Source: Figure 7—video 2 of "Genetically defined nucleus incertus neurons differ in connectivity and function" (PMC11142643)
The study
The authors made zebrafish driver lines for two neighbouring groups of neurons in the nucleus incertus (NI), a hindbrain structure. One group expresses gsc2, the other the neuropeptide gene rln3a. They examine the connections, activity and behavioural role of each group.

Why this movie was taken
It is part of a test of how each group behaves before and after a brief aversive stimulus. It shows rln3a neurons in the NI of one 7 dpf Tg(rln3a:QF2, he1.1:YFP); Tg(QUAS:GCaMP7a) larva, paralysed with α-bungarotoxin and embedded in agarose. The single grey channel is GCaMP7a, a calcium sensor that brightens when calcium rises. One mild electric shock (25 V, 200 ms) is given; text in the upper left corner marks it. Confocal imaging was at 5.2 Hz and playback is 3 times real speed. About half the file's frames are duplicates. No clock or scale bar is visible in the first and last frames; orientation is not stated for the movie.

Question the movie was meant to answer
What does calcium signal in individual rln3a NI neurons do before, during and after the shock?

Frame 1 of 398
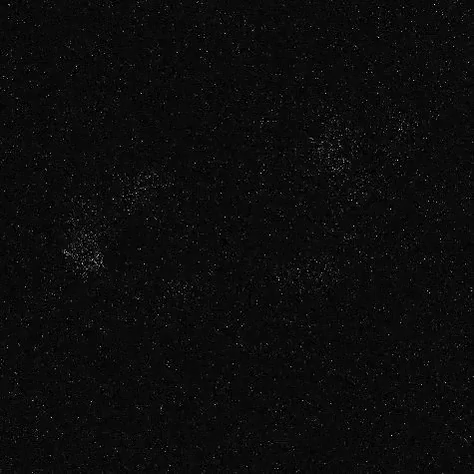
The larva's rln3a neurons are a small group of hindbrain cells in the nucleus incertus that express relaxin 3, a peptide that, in mammals, is linked to arousal and stress responses. Here rln3a regulatory sequence drives QF2, which switches on GCaMP7a through QUAS. When these neurons fire, voltage-gated channels admit calcium and the sensor brightens; as pumps and exchangers clear the calcium, it dims over a second or more, so each signal is a smoothed trace of recent spiking. α-Bungarotoxin blocks acetylcholine receptors at the muscle, so the larva cannot thrash, while most central circuits should keep working. The shock will test whether an aversive input recruits these neurons, suppresses them or leaves their ongoing firing unchanged, and whether all respond alike.

No shock is marked yet, so this is baseline. A handful of neurons show faint, soma-sized patches of GCaMP7a signal in two loose groups with a dark gap between, possibly the two sides of the midline. One neuron at the outer edge of one group is brightest, and the rest barely exceed detector noise, which fits low resting calcium. A single frame cannot separate recent firing in that cell from higher sensor expression or better focus.

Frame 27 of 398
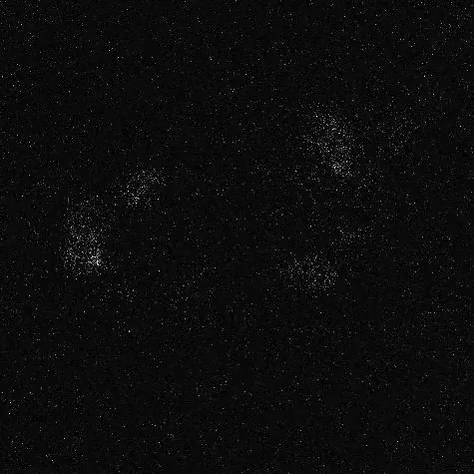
The rln3a neurons are probably spontaneously active before any shock, because calcium rises sharply in nearly all of them with no stimulus marked. GCaMP7a signal stays low for about 1.7 seconds (taking half the file's frames as duplicates), then roughly doubles above background over the last 0.8 seconds. The large upper and lower cells across the gap, both somata of the outer pair and their smaller neighbour all take part. The faint cell beside the large one gains only a little, and the dim soma below the first group does not change.

A climb over several frames fits a run of spikes adding calcium faster than it is cleared, rather than one brief synchronous burst. The near-simultaneous rise in both groups hints at shared excitatory input or coupling between the cells. A focus shift could also brighten several cells together, but the outlines barely move and one dim soma stays unchanged, so firing is the better reading. The outer lower soma stays brightest of the whole somata, but its lead narrows.

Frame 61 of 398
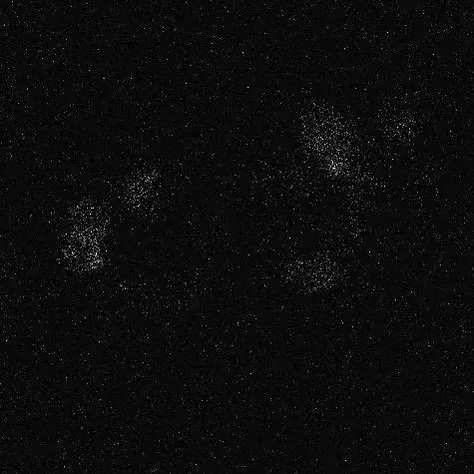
The rln3a neurons hold their raised calcium for about three more seconds with no shock marked. GCaMP7a signal in the lower cell across the gap climbs for another half second, to about three times its starting level, and then eases slightly. The large upper neuron keeps rising a little before it levels off, and the upper soma of the outer pair gains gradually while the lower soma stays flat. Their smaller neighbour also holds, and the faint cell beside the large neuron has risen clearly above its starting level, though it remains close to the noise in any one frame.

A single short burst should have begun to fade by now as calcium was cleared. The plateau therefore suggests continued low firing that balances calcium entry against removal. The cells also reach their plateaus at slightly different times, which a small focus shift would not easily produce. This plateau is the starting level for judging what follows.

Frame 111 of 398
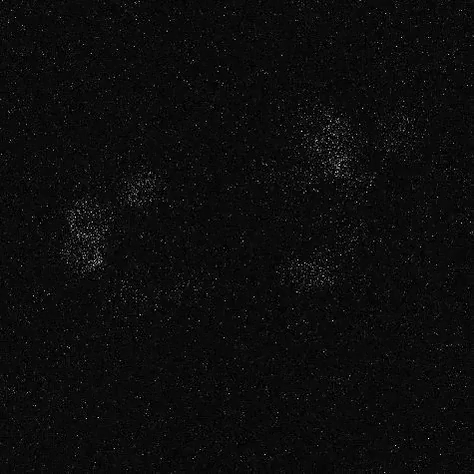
The rln3a neurons ease partway down from their raised level over about five seconds, with no shock marked and no new transient. GCaMP7a signal in the large upper neuron across the gap falls by about a quarter, the lower cell of that group by a similar amount, and the lower soma of the outer pair by about a fifth within the first second. The upper soma of the pair does not follow: it holds or gains slightly, while the smaller neighbour dips and recovers.

A gentle fall in most cells fits slightly less firing, with pumps and exchangers lowering calcium toward a new balance. The two adjoining somata of the pair take opposite courses, which argues that each cell sets its own calcium rather than both sharing one focus change or bleaching. All cells remain well above the level at which the recording began, so either low firing continues or resting calcium is now higher.

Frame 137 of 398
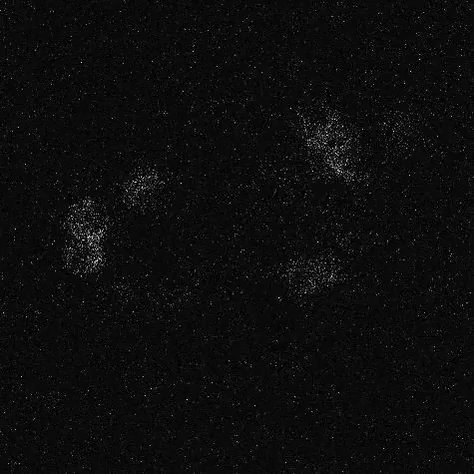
The rln3a neurons begin a strong calcium transient with no shock marked, the clearest sign so far of spontaneous firing. For about the first two seconds GCaMP7a signal holds or drifts down. Then, in about 0.6 seconds, it doubles in the large upper neuron across the gap and in the upper soma of the outer pair. The lower soma of the pair gains about half again, and their smaller neighbour and the lower cell across the gap gain somewhat less. The faint cell beside the large neuron is only starting to rise.

So steep a climb fits a burst of spikes admitting calcium faster than it can be cleared. Both groups join within a few frames, which suggests input shared across the gap or coupling between the cells. The unequal pace, with the large upper neuron leading, fits separate neurons recruited in turn better than a shift in focus, and the cell outlines do not move.

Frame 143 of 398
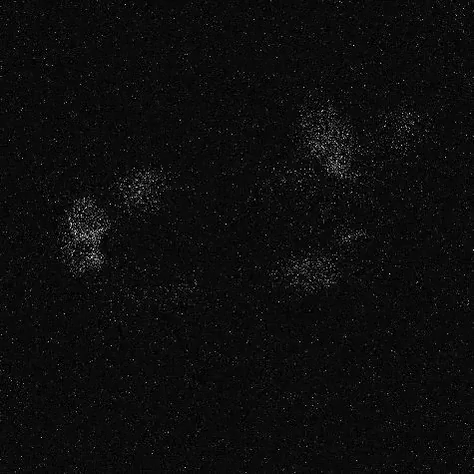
The rln3a neurons carry the calcium transient further over the next 0.6 seconds, still with no shock marked, but no longer in step. GCaMP7a signal in the upper soma of the outer pair climbs by another third or so and the lower soma follows. The large upper neuron across the gap, which led, is already levelling off, and the lower cell of that group pauses. The smaller neighbour and the faint cell beside the large neuron creep up.

These unequal courses suggest that the neurons share a drive but fire to their own timing, each adding spikes while calcium from the first ones is still being cleared. A weak, thin patch just above the lower cell also brightens with the rest. It is probably a neurite or the edge of a dim cell filled with the sensor, and its rise alongside the somata suggests that calcium enters there too.

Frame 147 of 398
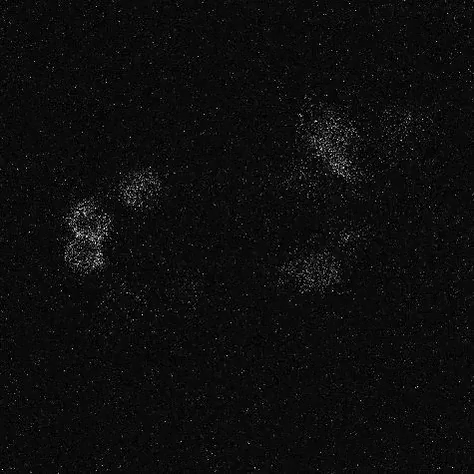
The rln3a transient reaches its peak in the upper soma of the outer pair during these 0.4 seconds, at about two and a half times its level before the rise, while other cells are still climbing. GCaMP7a signal gains most in the lower soma of the pair and in their smaller neighbour. The lower cell across the gap resumes its rise and the large upper neuron changes little. No shock is marked.

The brighter signal also shows the pair as two adjoining cells, each with a brighter rim and a dimmer centre. GCaMP without a nuclear-targeting signal is largely kept out of the nucleus, so the section probably passes through mid-soma and shows a cytoplasmic shell around it. The somata stay in place and keep their shape, so they are better seen because calcium is higher, not because the tissue has moved in depth.

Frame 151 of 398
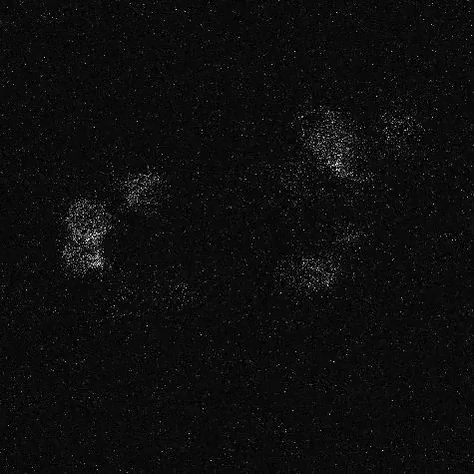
The rln3a neurons hand over within the transient: over about 0.4 seconds the upper soma of the outer pair stops rising while the lower soma brightens further, and no shock is marked. GCaMP7a signal also creeps up in both cells across the gap. The faint cell beside the large upper neuron is now about twice as bright as before the transient, so it is a real, active soma that joins late.

Two touching cells that peak at different moments are unlikely to be following a common shift in focus, and the difference points to separate spike trains. The large upper neuron, now better lit, looks like two adjoining lobes that meet at a bright lower tip. It may therefore be two neurons, with the tip marking where sensor-filled cytoplasm or a process lies in the section. The tip's lead is steady, so it is not a brief local calcium event.

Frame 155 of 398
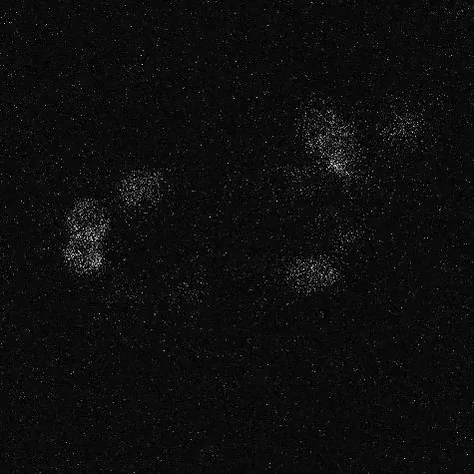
The rln3a neurons are at or near the top of their spontaneous transient over these 0.4 seconds, with no shock marked. GCaMP7a signal in the lower soma of the outer pair and the bright tip of the large upper patch reaches its highest level, at least double that before the rise. The lower cell across the gap and the faint cell beside the large patch still gain slightly. The upper soma of the outer pair has started to dim, so it is already clearing calcium while its neighbour is still full.

A peak that passes from one cell to the next over a second or so fits neurons recruited in sequence, or neurons that fire for different lengths of time under one shared drive. The waist between the outer pair's two somata persists, which supports two cells rather than one.

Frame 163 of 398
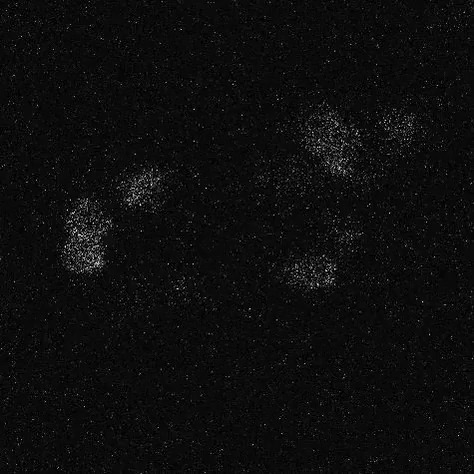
The rln3a transient passes its crest over about 0.8 seconds, with no shock marked. GCaMP7a signal in the smaller neighbour and the faint cell beside the large upper patch reaches its peak last, more than double the level before the rise. The lower soma of the outer pair and the lower cell across the gap hold their maximum. The upper soma of the pair keeps falling, and the tip of the large patch dims from its peak.

The cells therefore peak about a second and a half apart, from the upper soma of the pair to its smaller neighbour. Pumps and exchangers are already lowering calcium in the early cells while later cells are still being driven. The weak patch above the lower cell brightens together with the somata and fades slightly afterward, so it is probably a neurite or dim soma carrying the same signal.

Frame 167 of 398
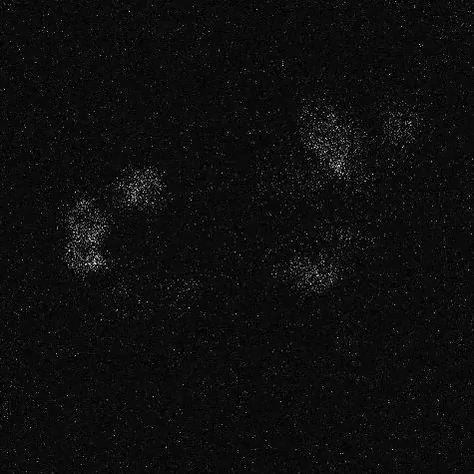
The rln3a neurons begin to fall back from their transient over about 0.4 seconds, before any shock is marked. GCaMP7a signal drops by about a tenth in both somata of the outer pair, in the lower cell across the gap and in the right-hand lobe of the large upper patch. The smaller neighbour, which peaked last, has barely started to fade. The thin patch above the lower cell dims faster than the somata, as a slender process with little volume for its membrane might.

A decline across both groups fits pumps and exchangers clearing calcium as firing eases. The inner lower corner of the pair's lower soma stays brightest throughout the rise and fall, so it probably marks where sensor-filled cytoplasm or a process lies in the section, rather than local calcium entry.

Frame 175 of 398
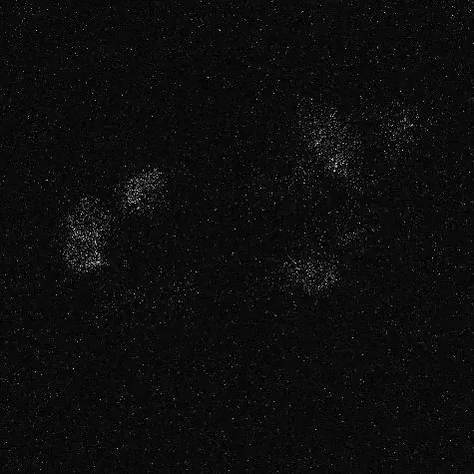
The rln3a neurons go on clearing calcium over about another 0.8 seconds, with still no shock marked. GCaMP7a signal falls by about a fifth in the large upper patch across the gap and in both somata of the outer pair. The lower cell across the gap follows, and the smaller neighbour and the faint cell beside the large patch fall more slowly.

The early cells are now about halfway back to their level before the transient, roughly two seconds after their peaks, which is the pace expected when firing eases and pumps and exchangers remove calcium with the sensor lagging behind. This decline matters for the test: calcium is already falling before the stimulus, so a further fall could not by itself be taken as shock-evoked inhibition.

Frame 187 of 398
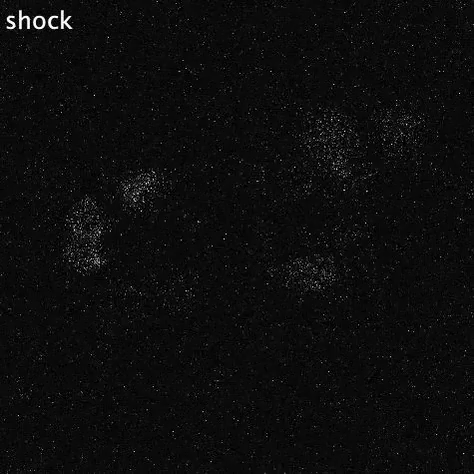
The rln3a neurons are still recovering from their own transient when the shock label appears, and none shows a calcium rise in roughly the next 0.6 seconds. GCaMP7a signal in both somata of the outer pair and in the large upper patch loses about another fifth to a quarter. The smaller neighbour and the lower cell across the gap fall less, and the faint cell holds. The decline began before the label and does not visibly steepen at it, so it is better read as continued calcium clearance than as suppression by the shock.

The label outlasts a 200 ms pulse, so it does not fix the moment of the stimulus. In the companion recording of gsc2 neurons, where the label covers the same frames, strong responses start only about 2.5 seconds after the label appears. The pulse may therefore not yet have arrived here, and the absence of an early rise says little.

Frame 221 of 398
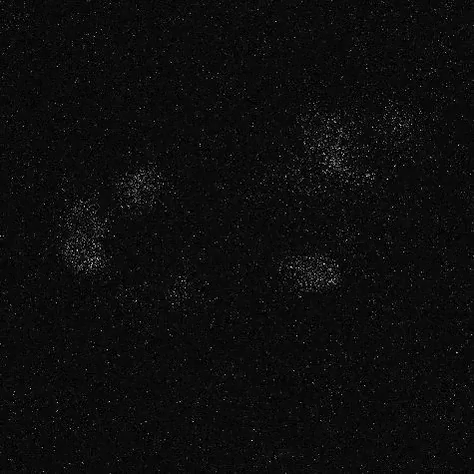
A subset of the rln3a neurons shows a small calcium rise that is probably timed to the shock. For about the first 1.6 seconds GCaMP7a signal keeps declining in most cells, and the label disappears. About 2.5 seconds after the label first appeared, the lower cell across the gap turns upward and doubles within about 1.3 seconds. The tip of the large upper patch and a thin process beside it brighten at the same time, as does a dim soma below the first group. The first group's smaller neighbour gains about a third and is already falling by the end.

The other cells do not clearly join: the outer pair's lower soma, both lobes of the large patch and the faint cell stay level or fall, so a general focus shift is unlikely. In the companion gsc2 recording, with the same label timing, strong responses start at this same moment, which suggests that the pulse arrives about then. The rln3a response is far weaker than those and no larger than the spontaneous transient before the label. A coincident spontaneous rise remains possible with one trial.

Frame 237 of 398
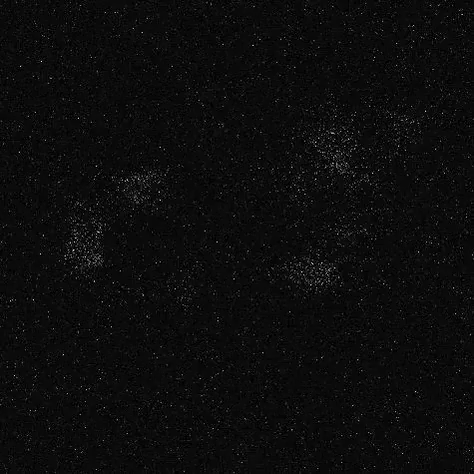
The rln3a neurons that rose after the shock let calcium fall again over these 1.5 seconds. GCaMP7a signal in the lower cell across the gap loses about a quarter, and the tip of the large upper patch, the dim soma below the first group and the smaller neighbour also decline. The fall over a second or two fits a few extra spikes followed by clearance through pumps and exchangers, so this was a brief rise, not a lasting change in firing.

The cells that had not risen dim too. Both somata of the outer pair, the lobes of the large patch and the faint cell fall by about a fifth or more, and the outer pair's upper soma is now below its level before the spontaneous transient. Mild inhibition after the shock could lower them, but so could the end of the low firing that held calcium up earlier, and the recording began at similarly low levels.

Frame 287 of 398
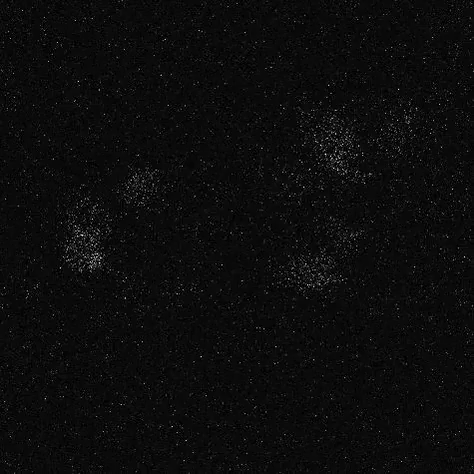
A different mix of rln3a neurons shows a late calcium rise, beginning roughly nine seconds after the shock label appeared. For the first 3.5 seconds or so GCaMP7a signal stays low or sags. Then, within about a second, it rises by more than half in the outer pair's lower soma, in the right-hand lobe and tip of the large upper patch and in the lower cell across the gap. The faint cell also gains. The pair's upper soma and the upper lobe of the large patch change little, and the smaller neighbour hardly at all.

The selectivity, with one member of the outer pair rising while its touching neighbour barely moves, fits a few spikes in particular cells better than a focus change. So late a rise is unlikely to be a direct shock response, and probably reflects returning spontaneous activity. It is much smaller than the transient before the shock.

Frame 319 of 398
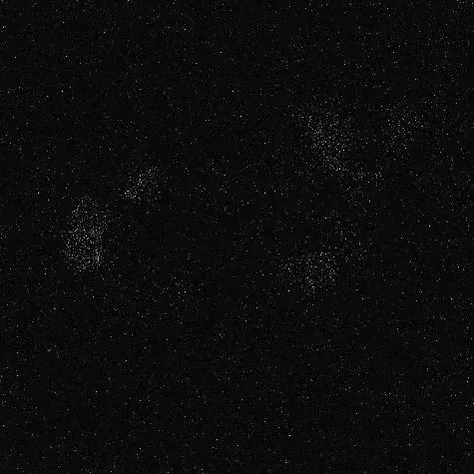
The late calcium rise in the subset of rln3a neurons fades over these three seconds, with no new burst, taking the cells to roughly 13 seconds after the shock label appeared. GCaMP7a signal in the right-hand lobe and tip of the large upper patch falls first, within the first second. The outer pair's lower soma holds its raised level for about a second and then loses a third, and the lower cell across the gap falls in step with it. The faint cell fades too.

A fall over one to two seconds fits pumps and exchangers clearing calcium after a few spikes, so the rise was brief. The pair's upper soma does the opposite and gains slightly while its neighbour dims. That again suggests the two touching cells fire separately, although the tissue has begun a slow drift in the plane and a slight tilt could add to it. I see no delayed shock response.

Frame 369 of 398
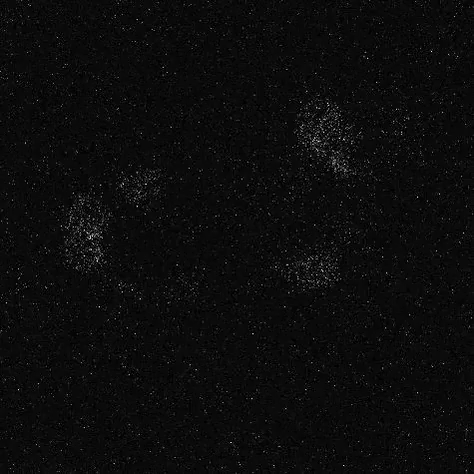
The rln3a neurons begin another calcium rise about 17.5 seconds after the shock label appeared. For roughly the first four seconds they only flicker near their low level, apart from a further decline in the outer pair's lower soma and in the faint cell. In the last 0.6 seconds or so GCaMP7a signal nearly doubles in the upper lobe of the large upper patch and climbs in its right-hand lobe and tip. The outer pair, their smaller neighbour and the lower cell across the gap gain about a quarter to a third, and the faint cell stays near the noise.

This time the upper lobe leads, whereas it stayed nearly silent in the rise about nine seconds after the label. A quick rise led by a different cell fits intermittent spontaneous firing, and nothing ties it to the stimulus. Whether it fades over the next second or two will show how long the firing lasts.

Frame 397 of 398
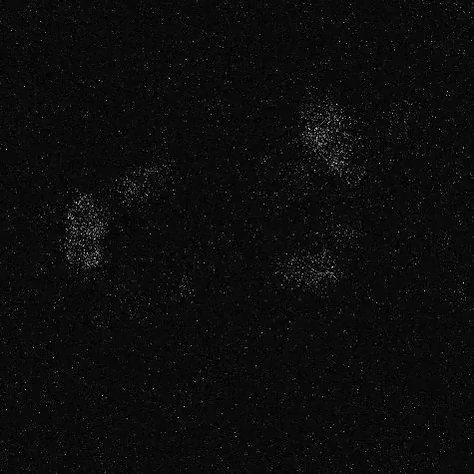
The rln3a neurons end the recording in the middle of another rise, roughly 21 seconds after the shock label appeared. GCaMP7a signal keeps climbing for the first second: the upper lobe of the large upper patch reaches about two and a half times its level before this rise and then holds. The outer pair's upper soma nearly doubles, then loses some of the gain and partly recovers. The pair's lower soma and the lower cell across the gap gain less and stay raised, while the smaller neighbour hardly changes. Calcium that stays up for two seconds suggests continued firing. A slow drift in the plane, about a tenth of a soma, is too small to produce such a rise by itself.

In this larva, then, these neurons are active by themselves, with rises before the shock and long after it. The shock is followed by only a small, brief rise in a subset, weaker than the spontaneous transient, and one trial cannot prove that it was evoked.

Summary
Neurons driven by rln3a regulatory sequence fire spikes that admit calcium, which GCaMP7a reports as a smoothed signal; calcium clearance then lets it fade. Every second frame of the file is a duplicate, so the recording lasts about 38 seconds. Calcium starts low and roughly doubles in nearly all cells at about 2 seconds, then eases partway down. The largest event comes before the shock: from about 12.5 seconds all the somata in both groups rise to between two and two and a half times their level, peaking about 1.5 seconds apart, and fall again over the next few seconds. The shock label appears at about 17 seconds, during this fall. At about 20 seconds a subset rises briefly: the lower cell across the gap, the tip of the large upper patch with a thin process, a dim soma below the first group and, weakly, the smaller neighbour. Other mixes of cells rise near 26 and 35 seconds. These swings are probably intermittent spontaneous firing.

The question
The movie answers this in large part for one larva. Before the shock, individual rln3a neurons are spontaneously active (frames 27, 137, 151, 163). During the label, calcium is already declining from that transient (frames 175, 187), so the dimmer cells afterward are not evidence of inhibition. Afterward, a few cells show a small rise (frames 213, 221) that fades by frame 237. In the companion gsc2 recording, with the label on the same frames, strong responses start at the same moment, about 2.5 seconds after the label appears, so the pulse probably arrives near then. The outer pair's lower soma, both lobes of the large patch and the faint cell show no clear response. Strong, general shock excitation is therefore unlikely. One trial cannot exclude coincidence, and weak inhibition could be hidden in the decline.

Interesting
1. Only a subset rises at the probable shock time (frames 205, 221). The nucleus incertus may hold rln3a cells with and without aversive input. Confidence is moderate for the timing and low for the cause. Repeated shocks and sham trials with ΔF/F for each soma would test it.

2. The transient before the shock is shared but staggered: the large patch and the outer pair's upper soma lead, and the smaller neighbour and faint cell peak last (frames 137, 147, 163). A common state-related drive with recruitment in turn could explain it. Cell shapes stay constant, so confidence that it is calcium is fairly high; confidence in the source is low. Blocking glutamate receptors or gap junctions would separate the sources. In rat slices, nucleus incertus neurons also fire without stimulation (PMC8913896).

3. Touching cells take different courses: the outer pair's lower soma rises without the upper near 26 seconds (frame 287), and the upper leads near 36 seconds (frame 379). Adjacent rln3a neurons may fire independently. Confidence is moderate, as a late slow drift could contribute. Voltage imaging with nuclear labels, which would also show whether the large patch is two cells, would test it.

